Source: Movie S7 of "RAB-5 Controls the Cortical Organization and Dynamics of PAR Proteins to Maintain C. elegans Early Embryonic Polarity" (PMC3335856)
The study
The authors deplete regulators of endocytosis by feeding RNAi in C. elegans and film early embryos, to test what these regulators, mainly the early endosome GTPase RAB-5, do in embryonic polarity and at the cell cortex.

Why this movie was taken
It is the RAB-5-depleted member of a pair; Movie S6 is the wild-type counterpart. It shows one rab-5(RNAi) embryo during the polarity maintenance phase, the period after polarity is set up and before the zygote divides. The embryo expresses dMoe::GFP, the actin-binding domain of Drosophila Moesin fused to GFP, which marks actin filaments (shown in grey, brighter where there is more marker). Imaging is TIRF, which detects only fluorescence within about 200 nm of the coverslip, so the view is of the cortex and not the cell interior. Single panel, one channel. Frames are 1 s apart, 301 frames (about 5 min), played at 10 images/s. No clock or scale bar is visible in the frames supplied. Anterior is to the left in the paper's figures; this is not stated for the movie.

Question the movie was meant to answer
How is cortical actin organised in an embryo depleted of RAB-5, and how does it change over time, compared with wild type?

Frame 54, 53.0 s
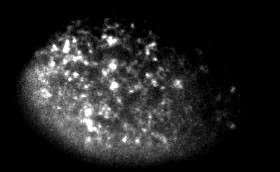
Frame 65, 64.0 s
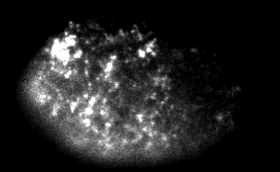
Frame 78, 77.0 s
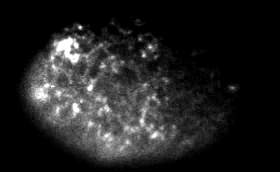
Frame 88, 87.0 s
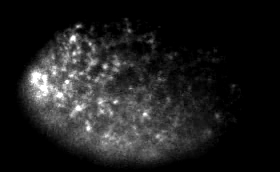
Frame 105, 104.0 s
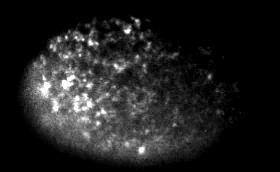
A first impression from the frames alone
The flank assembly contains a fixed actin-free hole well before it opens from within. Seen: in close-up, a dark gap of about a micrometre (if the embryo is about 50 µm long) sits at the inner side of the assembly at 64, 68 and 77 s at nearly the same place while the actin around it stays massive. A similar gap with an actin rim lies close by at 60 s. The assembly then becomes a C and fragments. The notes describe the opening but not that the gap is there from the time the clump fills. Inference: the clump may form around something that excludes actin, such as a membrane invagination, a stalled vesicle or a yolk granule pressed against the cortex. The opening would then follow a pre-existing weak point and need not be random disassembly. An endocytic object would be of special interest with RAB-5 depleted, but nothing here marks membrane.

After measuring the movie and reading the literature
Actin gathers around an ordinary dim cortical patch
In one RAB-5-depleted worm embryo a dim patch about a micrometre wide stays in place beside a large actin clump for about 25 seconds, but it is an open bay of ordinary background brightness, similar bays border clumps in the wild-type embryo, and the authors had already counted and timed dim patches of this kind.

What could not be tested comes first: this is one gap at one clump in one embryo, filmed in a single actin channel. No marker for membrane, granules, clathrin or myosin was imaged, so the cause of the gap is open.

The dark spot itself is real. It is found at one site in 24 of 25 frames from 59 to 83, and in 27 of 33 from 56 to 88, against 2% at random cortical points. The first reader was right that it accompanies the clump while it fills. I withdraw my earlier statement that it predates the clump: at that site it is found in only 1 of 20 frames from 36 to 55. A dim patch lies a few pixels away earlier, perhaps the same one drifting, and the defined bay appears only as bright foci grow around it at frames 56-60.

It is not an actin-free hole. At the level outlining the clump it is enclosed in 0 of 36 frames. Its brightness is that of ordinary cortex, rises as the clump matures, and it is bridged at frame 78. A second small hole in the clump, frames 59-62, fills in.

How the clump opens is mixed. The side far from the gap disappears first at all four thresholds tested, but that trend is confounded with position along the embryo. Near the gap the trend reverses weakly, the innermost pixels clear a few seconds before the next ring, and the gap widens at frames 80-85. Most of the clump therefore does not dissolve outward from the gap, but late local opening is real.

Such bays are not special to RAB-5 loss in these two movies: 10 of 13 clumps here and 4 of 5 in the wild-type embryo have one, with no consistent difference across eight settings. Long-lived well-lit dim spots are more frequent here (30 of 923 against 11 of 685 lasting 20 s), in line with the paper, but my detector does not reproduce the paper's threefold higher number.

The source paper already counts and times low-actin regions, citing this movie, and shows some shared with PAR-6. Its dynamin results argue indirectly against an endocytic cause.

Conclusion: most likely a published kind of dim region with bright foci grown around it. The inference that the clump formed around an excluding object is not supported, and not excluded.

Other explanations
(a) Void between separately growing foci, nothing excluding actin. For: the bay appears only as foci grow around it, with floor at background level. Against: it stays put for 25 s. About 60% as the cause; a form of the best explanation.
(b) An object or lifted membrane (yolk granule, invagination) keeps actin away. For: fixed residence; in Fig. 5C some dim regions are shared by PAR-6 and dMoe, and PAR-6 movie S5 has very long-lived holes. Against: brightening and bridging at frame 78; defined only with the clump. Untested. About 20%; also compatible with the published class.
(c) A stalled endocytic structure organises the clump. Against: the paper finds LFI counts no higher in dyn-1(RNAi), and still high in rab-5 dyn-1(RNAi) (n=3 embryos each), which is indirect; Fig. 4 does show more PAR-6/clathrin overlap after RAB-5 loss, but not at dim regions. About 3%.
(d) Pre-existing weak point that directs the opening. For: late widening, positive local trend, innermost 5 px cleared before the next ring. Against: most of the far side is already lost. About 12%.
(e) Saturation or blur creating the gap. Against: a contrast of about 2-4 fold in most frames. About 2%; saturation does exaggerate the clump.

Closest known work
Nearest: PMC3335856 (source; passages and figures opened). Same marker, movie and class of dim region, already counted and timed. What is left as new is only a description of one such region bordering one transient clump.
PMC2323969 (opened, passages): in wild type GFP::MOE changes from a meshwork to discrete anterior puncta at pronuclear meeting, in rapid flux; no dark regions in the passages read.
PMC5354522 (opened, passages): pulsatile wild-type myosin foci, time constant about 30 s; similar timescale to the clump, different molecule, no gaps in the passages read.
PMC6679585 (opened, passages): apparent membrane domains are filopodia, some pressed on the surface by the eggshell; bright membrane structures, not dark actin gaps.
PMC2924899 (search abstract only): invaginations after actomyosin perturbation; not tested here.

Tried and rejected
Withdrawn: my claim that the gap predates the clump by 15-20 s; the nearest-minimum tracker tends to find some minimum, and the fixed-site detector with random-point null gives 1/20 frames in 36-55.
Failed: fill-holes at the gap, 0/36 frames, though it found the small hole of frames 59, 60 and 62; percentile clump threshold, which fell at saturation, replaced by fixed grey levels, assuming similar display scaling in both movies; depth from outer edge against loss, uninformative.
Against my reading: distance trend reverses near the gap; innermost 5 px clear early; hole density not higher than wild type with my detector.
Cannot be run: membrane, granule, clathrin or myosin markers at the gap; replicate embryos.
Searches: checks.

